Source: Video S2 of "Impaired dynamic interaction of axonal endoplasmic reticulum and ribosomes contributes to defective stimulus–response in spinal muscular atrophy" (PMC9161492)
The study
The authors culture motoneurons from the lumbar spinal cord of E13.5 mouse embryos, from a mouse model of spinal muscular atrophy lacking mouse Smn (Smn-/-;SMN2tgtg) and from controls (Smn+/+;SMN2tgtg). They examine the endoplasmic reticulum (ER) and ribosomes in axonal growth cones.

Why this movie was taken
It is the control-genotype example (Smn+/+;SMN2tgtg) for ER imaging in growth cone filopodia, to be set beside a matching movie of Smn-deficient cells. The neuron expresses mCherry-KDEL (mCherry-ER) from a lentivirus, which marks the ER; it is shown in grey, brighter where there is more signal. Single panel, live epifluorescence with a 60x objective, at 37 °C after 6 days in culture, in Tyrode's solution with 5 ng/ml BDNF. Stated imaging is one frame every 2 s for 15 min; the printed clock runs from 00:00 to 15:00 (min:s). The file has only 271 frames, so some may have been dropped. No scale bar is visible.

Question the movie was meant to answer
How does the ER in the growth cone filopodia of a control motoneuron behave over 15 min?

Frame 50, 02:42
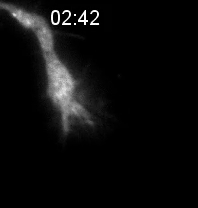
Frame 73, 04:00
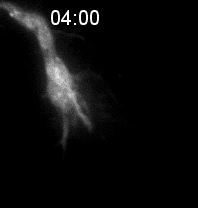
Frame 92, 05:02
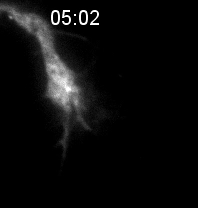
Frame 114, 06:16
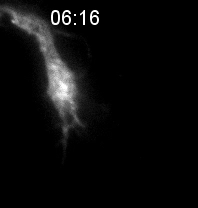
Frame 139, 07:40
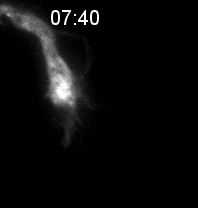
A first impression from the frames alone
A filopodial ER strand appears to feed a compact ER focus that moves back into the core and seeds later dense packing. Seen: at 03:50 to 04:00 the sideways branch holds a well-filled ER strand continuous with a streak along the core's flank. By 04:16 a small, very bright focus sits at the branch base. It drifts rearward through 05:02 while the branch dims and bends, and by 06:50 a much larger dense mass occupies the core. Before 04:16 the core ER is fairly even; afterwards a dense region is nearly always present. Known: the actin-rich periphery undergoes retrograde flow, and ER can stack or form compact arrays. Inference: ER withdrawn from a filopodium may arrive as a discrete parcel and act as a starting point for packing in the core. The alternative is that ER already in the core bundles there, since the core's total signal did not rise measurably.

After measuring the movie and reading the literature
ER gathers into a bead at filopodium base
In one control nerve growth cone, as a finger-like branch lost its ER signal, a bright ER bead formed at the branch's root, slid back and became part of a lasting dense patch; whether it caused that patch is untested, and two similar dense spots in a second, Smn-deficient cell faded away.

Untested: whether material in the bead came from the filopodium, and whether the bead caused the later dense mass. Both need labels or z-stacks that this file lacks. Lasting packing followed 1 of 3 foci seen in two cells.

The bead itself is real. From about 04:00 (frames 73-74) a bright ER spot condenses where the sideways branch joins the growth cone, sharpens in place until frame 81, then moves rearward about 11 pixels by frame 116 while the core's centre barely moves. That is movement within the growth cone, not drift.

The branch could have supplied it in quantity: it lost about 6-9 thousand units from frame 68 to 80, against a focus excess near 5 thousand. The reader's first refutation test therefore does not refute the idea. Several measurements go against a simple parcel. ER in the surrounding ring and adjoining core dimmed as the bead began; the larger-region budget fell about 9% before partly recovering; the neighbouring filopodium gained about 4 thousand units. No travelling packet was resolved, and the earlier bright stretch of branch faded before the bead formed. Earlier branch collapses in the same cell left no lasting bead. Withdrawal plus local bunching fits best, but a fold or a strand seen end-on is not excluded.

The later dense region grows contiguously from the bead, joined at frame 112 by a separate patch. The periphery lost 18 thousand units and the core gained 15 thousand by frame 122, correcting the reader's remark that core signal did not rise; the core gain had shrunk by frame 130. Uniform contraction predicts 40-50% of the bright pixels at frames 126-130, but not the early bead. Peripheral signal and bright-core pixels are not coupled frame by frame.

In the one comparable Smn-deficient movie, ER filling a filopodium rounds up and merges with the core at frames 88-114, and an earlier focus forms at frames 46-62. Both disperse. A focus is therefore neither special to the control nor sufficient for lasting packing, with the caveat that brightness there was not bleach-corrected. One cell per genotype supports no genotype claim.

The paper shows this cell in Fig. 1a, marks only filopodia, and reports overall ER dynamics and actin dependence. The bead is not described in what I read; the image of Fig. S2 was not seen. It fits known actin-linked ER movement, so it is a modest new case of a known kind.

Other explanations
1) Local fold, stack or end-on strand at the base without net import (about 0.25). For: ring and upstream core dim at f68-76, large-ROI sum shows no gain by f80; widefield cannot separate thickness from density. Against: signal within r<9 rises from 31.6k (f74) to 33.9k (f82) as the branch falls.
2) Filopodial parcel that seeds packing (about 0.08). For: the dense region grows contiguously from the bead. Against: lasting packing followed 1 of 3 foci; both foci in Smn-/- S1 dispersed (no pixels above the high threshold by f81 and f121); a second patch arose separately at f112; earlier collapses in this cell left no bead. Caveat: the S1 threshold was not bleach-corrected, the tracker jumped at f104-106 and contrast briefly rose again at f112-116.
3) Contraction alone: core area falls from about 1130 to 960 px; uniform scaling predicts 76 bright pixels at f126 (145 seen) and 65 at f130 (160 seen), so about 40-50% of the mass; it predicts 1.5 against 11 seen at f80, so not the bead.
4) Artefact (drift, focus, saturation, duplicated frames): under 0.05 for the bead; out-of-plane bending may exaggerate branch loss.

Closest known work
Nearest opened: PMC9161492 (source): same cell, actin-dependent ER movement in filopodia and core. Left as new: the bead at a filopodium base, its rearward path and the signal budget, in one cell. It cites earlier work (its ref 25, not found in the searches, not read) for actin and myosin VI dependence of filopodial ER movement, which could contain similar events.
PMC3907062 (opened, passages): STIM1 and store-operated calcium entry in Xenopus growth cones; no ER withdrawal or compaction in the passages read.
Not opened, search openings only: PMC7546627 (brief ER visits to dendritic spines, myosin V), PMC11338522 (axonal ER tubules and local translation), PMC3281045 (retrograde actin flow in growth cones).
Searches covered openly licensed titles and abstracts only; older growth-cone ER imaging papers did not surface.

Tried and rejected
Fixed-path and ridge-following kymographs for a discrete packet: rearward streaks, none tracked continuously into the bead. High-pass correlation of peripheral signal with bright-core pixels -0.003, and of core area with bright-core pixels -0.08: no frame-scale coupling; the strong raw correlations (-0.86, -0.76) are shared trend. The high-pass periphery/core-sum anticorrelation (-0.73) may be threshold exchange between the masks. Relative DoG comparison across movies: S1 peaks at 0.85 of its median and core movie S4 at 1.15, against 0.70 in the main movie, so the bead is not unusually strong by that measure; core-movie scales differ, so those values are weak evidence. The first core/total table used wrong coordinates, replaced by a check. Speeds in microns not given: scale bar only partly seen.

